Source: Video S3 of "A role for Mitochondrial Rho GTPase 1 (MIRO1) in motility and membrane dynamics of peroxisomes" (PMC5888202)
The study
The authors express a MIRO1 version targeted only to peroxisomes (Myc-MIRO1-Pex) in cultured mammalian cells, including skin fibroblasts from a healthy control and from patients lacking PEX5 or PEX14. They use live imaging, automated tracking and mathematical modelling to ask whether it affects peroxisome distribution, movement, number and shape.

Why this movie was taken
It is the control without MIRO1 expression, to be compared with a matching movie of a cell expressing Myc-MIRO1-Pex. It shows a C109 cell (healthy human skin fibroblast) transfected only with EGFP-ACBD5 TMD-T, EGFP fused to the membrane anchor and tail of ACBD5; green labels the peroxisomal membrane. Single panel, spinning disk microscope, 37°C. For fibroblasts, stacks of 9 planes (0.5 µm, 100 ms exposure per plane) were taken in a continuous stream; the file has 125 frames, played at 10× real speed. The exact frame interval is not stated and no clock is printed. Scale bar 20 µm.

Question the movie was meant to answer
How many peroxisomes does a control fibroblast have, how are they distributed, and how do they move over time?

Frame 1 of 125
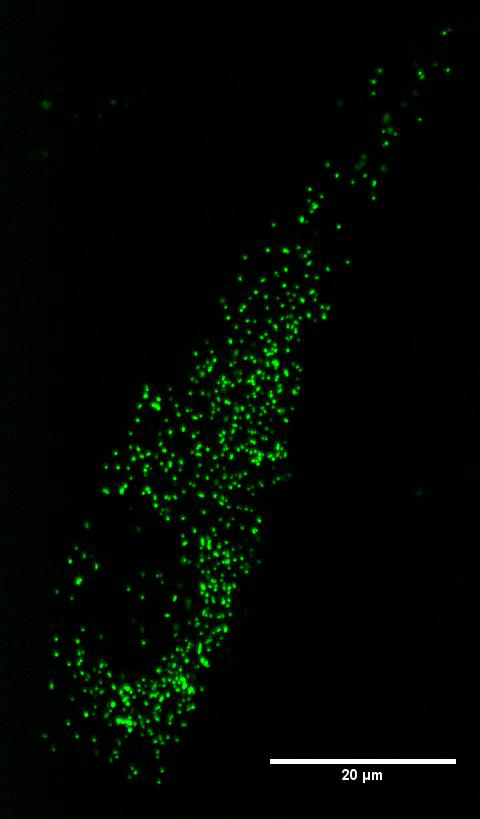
This healthy skin fibroblast keeps its peroxisomes as a large population of separate small organelles, which carry out fatty-acid oxidation, ether-lipid synthesis and peroxide metabolism. EGFP-ACBD5 TMD-T, a tail-anchored reporter, marks their membranes. It carries only the membrane anchor and tail of ACBD5, so it should lack the part that binds VAP proteins on the ER and should not add extra tethers.

In mammalian cells generally, most peroxisomes jiggle locally, many held to the ER by endogenous ACBD5-VAPB contacts, while a minority make fast runs along microtubules driven by kinesin and dynein. MIRO1 can link organelles to these motors. This cell lacks the peroxisome-targeted MIRO1, so it sets the baseline for number, spread and motility.

At the start, several hundred peroxisomes fill the cell body and flank a dark oval that is almost certainly the nucleus; the few over it probably lie above or below it in the stack. They thin out along the tapering process but reach far into it, without massing at the tip or collapsing to one perinuclear spot. Most are round puncta near the resolution limit; the few rods and clumps could be elongated peroxisomes or close neighbours. Motion cannot be judged from one frame.

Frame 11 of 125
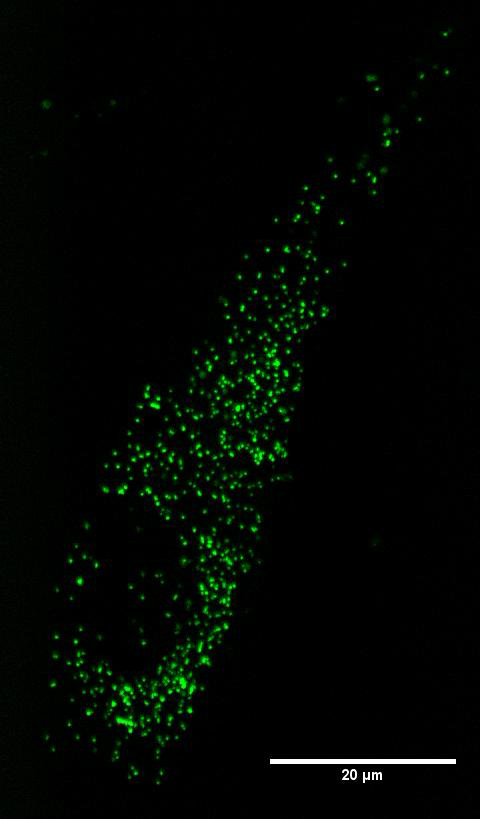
Most of the fibroblast's peroxisomes are held close to where they started, which fits the local, tethered behaviour expected of the majority. Beside the nucleus and through the cell body, recognisable constellations persist while individual organelles shift by a few tenths of a micrometre. If each frame is one nine-plane stack, this spans roughly 10 s. ER contacts, crowding and cytoskeletal jostling could all contribute to such confinement, and the marker cannot separate them.

Movement is not uniform. In the tapering process, a small group rearranges by about 1 µm, and two of its members end so close together that they look like one elongated body. Brief motor-driven steps are possible, but so is passive displacement, and apparent merging need not be fusion. No long, directed run can be followed with confidence in the dense regions.

Overall number and spread hold steady, with no net shift toward the tip or the nucleus. The clump below the nucleus also persists, so it is a stable arrangement rather than a chance crossing.

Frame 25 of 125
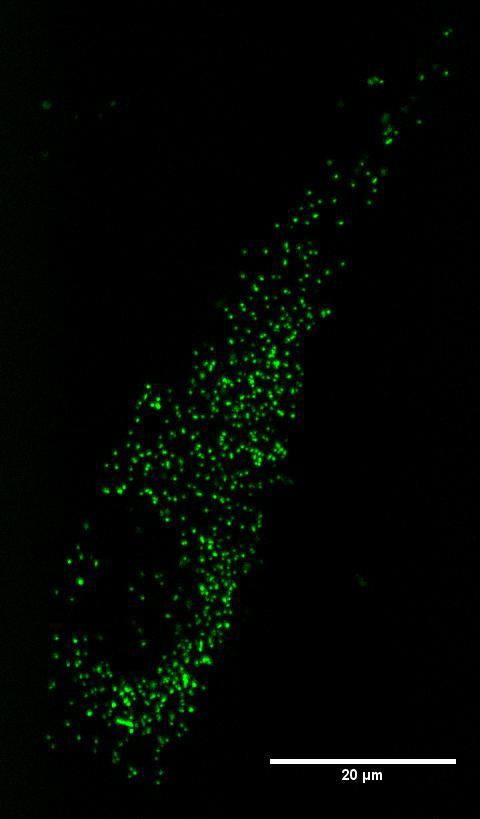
The fibroblast keeps most of its peroxisomes locally confined. Constellations beside the nucleus and at the shoulder stay recognisable, with members shifting by a fraction of a micrometre. The typical displacement since the start has crept up from about 0.13 to 0.21 µm, so the organelles are not locked in place; they wander slowly, which fits loose tethers, crowding or a slowly deforming ER and cytoskeleton, none of which can be told apart here.

Against this background, one peroxisome where the cell body narrows makes a directed move. Early in the interval it slides about 1.9 µm inward, toward the nucleus, within some five frames, then blends into a local group. That would fit a brief dynein-driven pull on a microtubule, although tracks and polarity are unlabelled.

Farther up the process, a loose group rearranges by about 1-2 µm and its close neighbours spread apart as separate puncta, which fits transient apposition better than fusion. In the outer process, a blurred cluster resolves into a short row, perhaps partly a focus change. At the cell's edge, a close pair swivels without parting, so the two may be linked or share an anchor. The rod-like body below the nucleus persists, and number and spread stay steady.

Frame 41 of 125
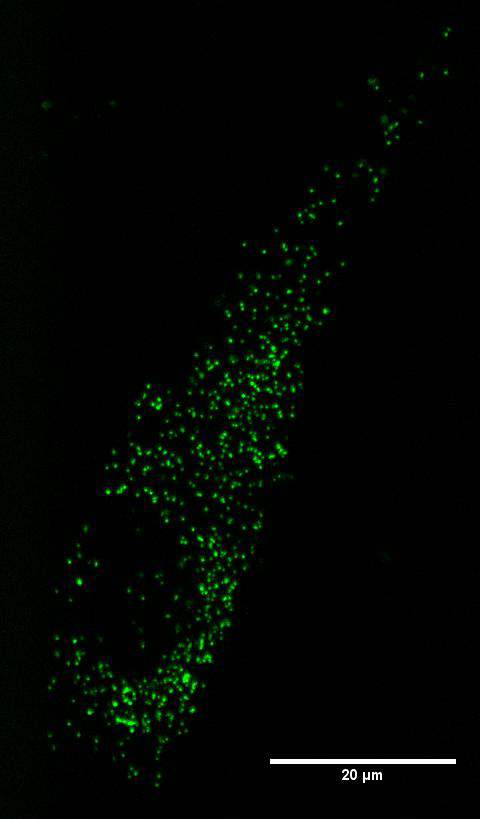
The fibroblast is still holding most of its peroxisomes in place: beside the nucleus and at the shoulder, the same constellations persist with sub-micrometre shifts. Confinement over this longer span strengthens the case for anchoring or caging, though ER tethers and crowding remain inseparable.

Change is concentrated in small groups. At the cell's edge, the swivelling pair closes into one compact spot by mid-interval and stays so. The two are probably overlapping or stacked in depth, since mature mammalian peroxisomes are not generally thought to fuse. Farther out, the short row folds into a tighter cluster, while the loose group in the process shifts again by roughly 1 µm. Such moves could come from brief motor pulls or cytoskeletal drag; no sustained run is evident.

Below the nucleus, the rod-like body persists. Overall spread is steady, and slight dimming, perhaps bleaching, means fewer faint puncta need not indicate peroxisome loss.

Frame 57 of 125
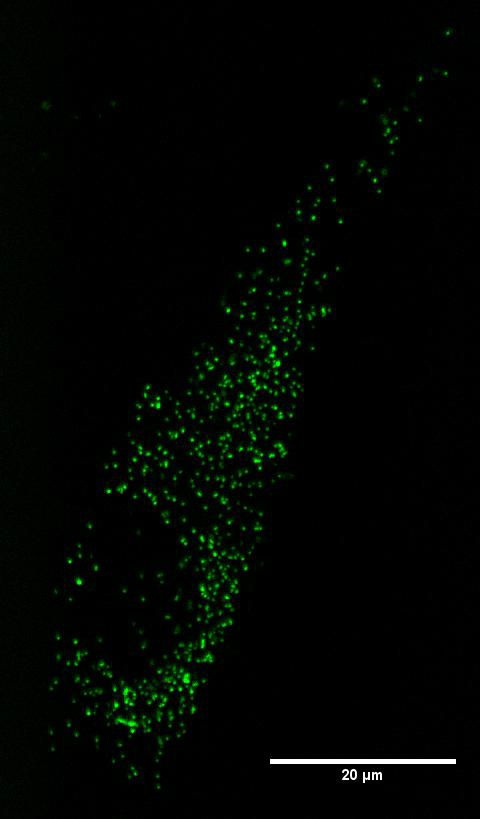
Most of the fibroblast's peroxisomes remain anchored or caged: constellations beside the nucleus and at the shoulder persist, as does the rod-like body below the nucleus. A few, however, now break away.

One peroxisome at the cell margin opposite the shoulder leaves its neighbours and slides inward, toward the nucleus, covering about 2.8 µm in seven frames, then stops alone and stays put. In the dense cell body, another moves about 2.5 µm outward and then drifts half of that way back. Run, stop and reversal fit motors that engage briefly before anchors or opposing motors take over, although motors and microtubules are unlabelled.

Where the cell body narrows into the process, separate peroxisomes come to lie in single file, a beaded row roughly 10 µm long and parallel to the cell's long axis. Its upper part is recognisable early, and it becomes clearest at the end. These organelles probably share a microtubule or bundle; a single fast organelle caught in successive planes is less likely, since part of the row persists. Alignment alone does not show transport.

At the cell's edge, the compact spot elongates and resolves into neighbouring puncta. It did not stay closed, which supports overlap rather than fusion.

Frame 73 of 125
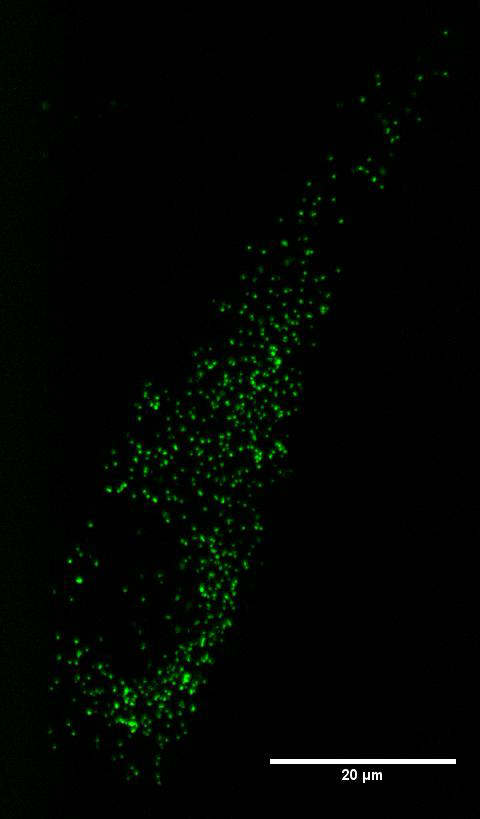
The fibroblast's peroxisomes remain mostly anchored or caged: constellations beside the nucleus and at the shoulder are still recognisable, and the population has moved neither outward nor inward.

The single file where the cell body narrows loosens gradually. Its lower members drift out of line early, while several upper ones stay roughly aligned until late in the interval, leaving a sparser, irregular row. Because the row did not travel as a unit, it was probably a set of individually held peroxisomes briefly lined up along a shared track, or by chance, rather than a convoy under transport.

Farther out in the process, a small cluster reshuffles by about 1 µm but keeps its station, consistent with short motor pulls or cytoskeletal drag on otherwise restrained organelles. The rod-like body below the nucleus persists but looks shorter and more uneven, so it could be several adjacent peroxisomes; division cannot be resolved here. No long run can be followed.

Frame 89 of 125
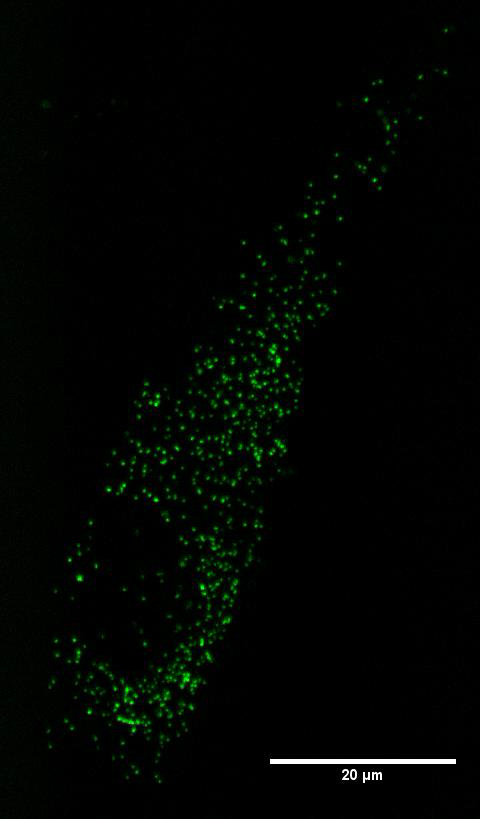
The fibroblast still keeps most of its peroxisomes anchored or caged: groups at the shoulder and beside the nucleus hold their arrangement, and overall spread does not change. In the dense cell body, a C-shaped arc of peroxisomes about 2 µm across persists for most of the interval. It may surround an unlabelled organelle, such as a lipid droplet, or be chance packing.

One peroxisome makes a clear directed run. The isolated one at the margin opposite the shoulder, which had stopped there after its earlier inward slide, shifts by about 1 µm and then travels roughly 5.5 µm farther toward the nucleus in some seven frames, following the cell's long axis, before it halts among the peroxisomes near the margin. At one stack per frame this is about 0.8 µm/s, a speed expected of microtubule motors. Release, run and renewed arrest would fit a dynein-driven pull between two anchored states, though microtubule polarity is not visible.

Farther out in the process, a pair opens to about 1.3 µm, closes again and then turns from lengthwise to crosswise, so any link between the two is loose. Below the nucleus, the rod-like body again appears as a beaded line about 2 µm long, so its earlier shortening was probably rearrangement or a focus change rather than division.

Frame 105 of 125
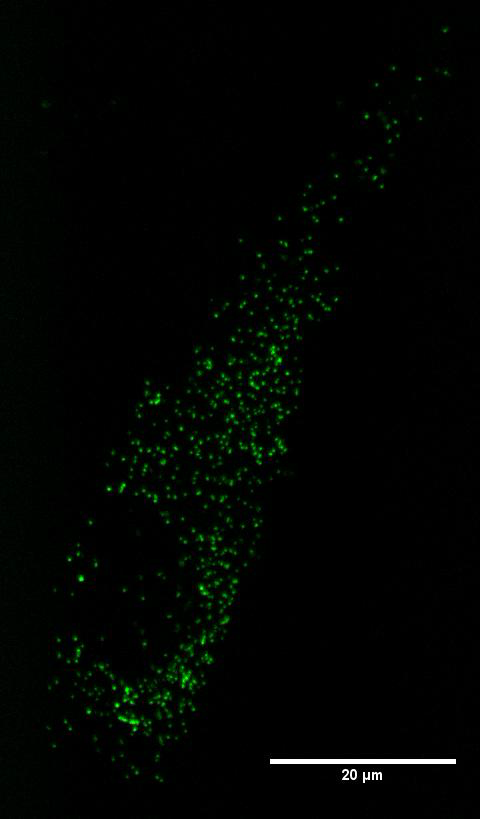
Anchoring or caging still dominates in this fibroblast: groups at the shoulder, beside the nucleus and in the dense cell body keep their places, with mostly sub-micrometre shifts. At the shoulder, a loose ring of peroxisomes tightens early and stays compact, a local rearrangement rather than a relocation.

In the outer process, the pair of peroxisomes separates. One stays near its starting position, while the other moves jerkily: it first shifts slightly inward and returns, then advances about 1.4 µm toward the tip, slips back by roughly 0.8 µm, and advances again by about 1.3 µm at the end. Such back-and-forth progress could reflect competing kinesin and dynein, or a kinesin pulling against an elastic tether; pure cytoskeletal drag is less likely, because its former neighbour does not move with it. With the inward runs at the cell margin, it shows that a few peroxisomes travel in both directions without MIRO1-Pex.

Below the nucleus, the rod opens into two bodies about 1.1 µm apart, with a dim gap that is widest early and partly refilled by the end. This could be two neighbours lying end to end, or one elongated peroxisome with a thin bridge too faint to see; the movie cannot tell separation from division. Overall spread is unchanged, and further dimming makes faint peroxisomes unreliable to count.

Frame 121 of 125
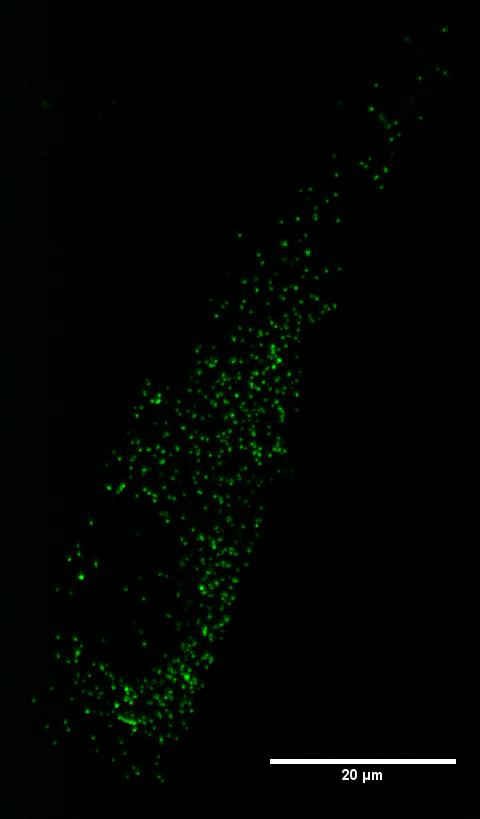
Most of the fibroblast's peroxisomes stay anchored or caged, holding their groups at the shoulder, beside the nucleus and over it. This is the control pattern: a broadly dispersed population of several hundred, with only a small mobile minority.

The longest run of the movie falls in this interval. A faint peroxisome in the cell body above the shoulder moves smoothly outward, roughly parallel to the cell margin, past neighbours that stay still. It covers nearly 8 µm in about eleven frames, or about 0.7 µm/s at one stack per frame. Sustained motion at this speed through stationary neighbours fits transport by a microtubule motor, probably kinesin if plus ends point outward.

In the outer process, the peroxisome that left its partner continues in steps: about 1.6 µm toward the tip, a pause of some five frames, then another 1.7 µm. It dims as it goes, perhaps leaving focus, but can be followed throughout. Near the margin below the nucleus, another leaves its place about 2 µm inside the edge, moves out to the edge and then about 2 µm along it, so peripheral peroxisomes too are released at times.

Along the nucleus's inner flank, a spot moves about 1 µm early, then remains a short elongated body. Below the nucleus, the gap in the rod closes until it is again one continuous body, with no change in overall spread.

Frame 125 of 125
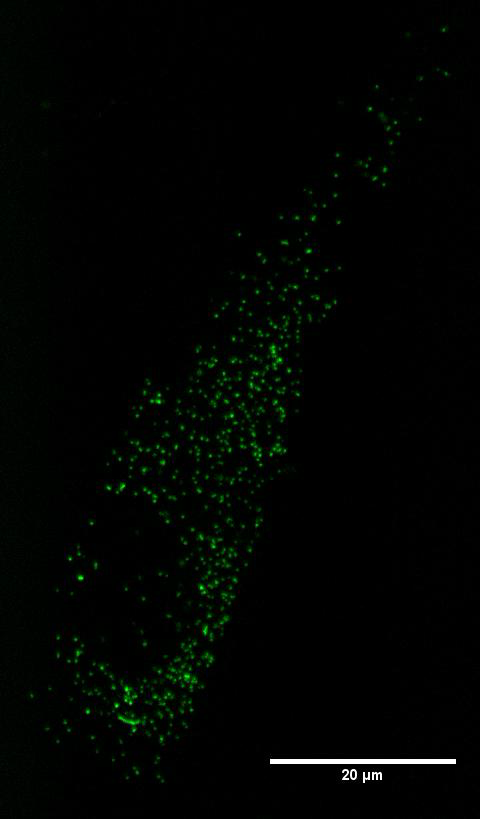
Over these last few frames, the fibroblast's peroxisomes stay anchored or caged. Groups at the shoulder, around the nucleus and in the dense cell body keep their layout, with mostly sub-micrometre shifts, and no new long run can be followed. The outward-moving peroxisome in the outer process edges only about 0.5 µm farther, and the one at the margin below the nucleus drifts back by about as much.

Below the nucleus, the rod stays a continuous, gently curved line a little over 2 µm long. Its shape alone would suit one flexible, elongated peroxisome, but it had opened into two bodies not long before. Since mature peroxisomes do not appear to fuse [PMC9221819], the continuity means either that a thin bridge was there all along or that two neighbours have closed up end to end. In other work, elongation often precedes fission, but none is resolved here.

As a baseline without MIRO1-Pex, this cell shows several hundred mostly round peroxisomes, broadly dispersed and reaching into the process without massing at its tip. Most are confined, and the few runs, in either direction, do not redistribute the population.

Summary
This healthy fibroblast keeps roughly 500-560 resolvable, mostly round peroxisomes spread through the cell body, around the nucleus and far into the process. At one stack per frame the movie lasts roughly 2 min, though the interval is not stated. Most peroxisomes appear anchored or loosely caged: groups at the shoulder and beside the nucleus remain recognisable from frame 1 to 125. A typical organelle shifts about 0.13 µm in ten frames and 0.4 µm over the whole movie. Endogenous ACBD5-VAPB contacts with the ER probably contribute; in other human fibroblasts, silencing ACBD5 raises mean peroxisome speed from about 70 to 100 nm/s [PMC5294785]. Crowding could also confine them.

A small minority makes directed moves. Inward: about 1.9 µm (frames 11-16), then 2.8 and 5.5 µm by one peroxisome at the cell margin (frames 43-50 and 80-87). Outward: nearly 8 µm in the cell body (frames 107-118) and about 5.5 µm in steps in the outer process (frames 95-125). The faster runs reach 0.7-0.8 µm per frame, which would fit dynein and kinesin, although microtubules are unlabelled. Some peroxisomes line up in a roughly 10 µm row around frame 57 that loosens by frame 73. Overall spread does not change, while the signal fades by about 40%, probably through bleaching.

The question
The movie answers this largely for one cell. Distribution is clear: frames 1, 25, 73, 105 and 125 show a broad, stable spread with sparser peroxisomes in the process and no massing at its tip. Number is approximate, because crowded organelles overlap; allowing for fading, the count of resolvable peroxisomes stays within a few percent, so no net gain or loss is evident.

Movement is mainly local and confined, with a handful of traceable runs of about 2-8 µm in both directions. A reliable mobile fraction cannot be given, because faint runs through dense regions are easily missed or confused, and true speeds need the frame interval. In the matching movie of a cell with MIRO1-Pex, mean displacement over ten frames is somewhat larger (0.22 against 0.18 µm here), but one cell of each kind cannot establish an effect.

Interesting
1. The rod below the nucleus lasts all movie, opens into two bodies about 1.1 µm apart around frames 93-97, and is continuous again by about frame 119. Two neighbours lying end to end, or one elongated peroxisome with a thin bridge, would both explain this; confidence in either is low to moderate. Super-resolution imaging and photobleaching one end would show whether the membrane is continuous, and labelled DRP1 would show whether the gap is a fission site.

2. One peroxisome at the cell margin runs inward, stops for about 30 frames, then runs again and stops (frames 43-87), and another in the outer process advances, slips back and advances (frames 95-105). Switching between anchored and motor-driven states is likely; what sets the switch is unknown. Imaging with ER and microtubule markers, and with ACBD5 depletion or dynein inhibition, would test whether tether release starts a run.

3. Peroxisomes where the cell body narrows into the process rearrange more than those around the nucleus, with a median of about 0.39 against 0.21 µm over 40 frames, whereas those in the outermost process do not clearly do so. Tethering may be weaker there, or microtubule tracks more organised. Confidence is low to moderate, because density affects how well organelles can be followed. Density-matched tracking, plus ACBD5 depletion or nocodazole, would separate these explanations.

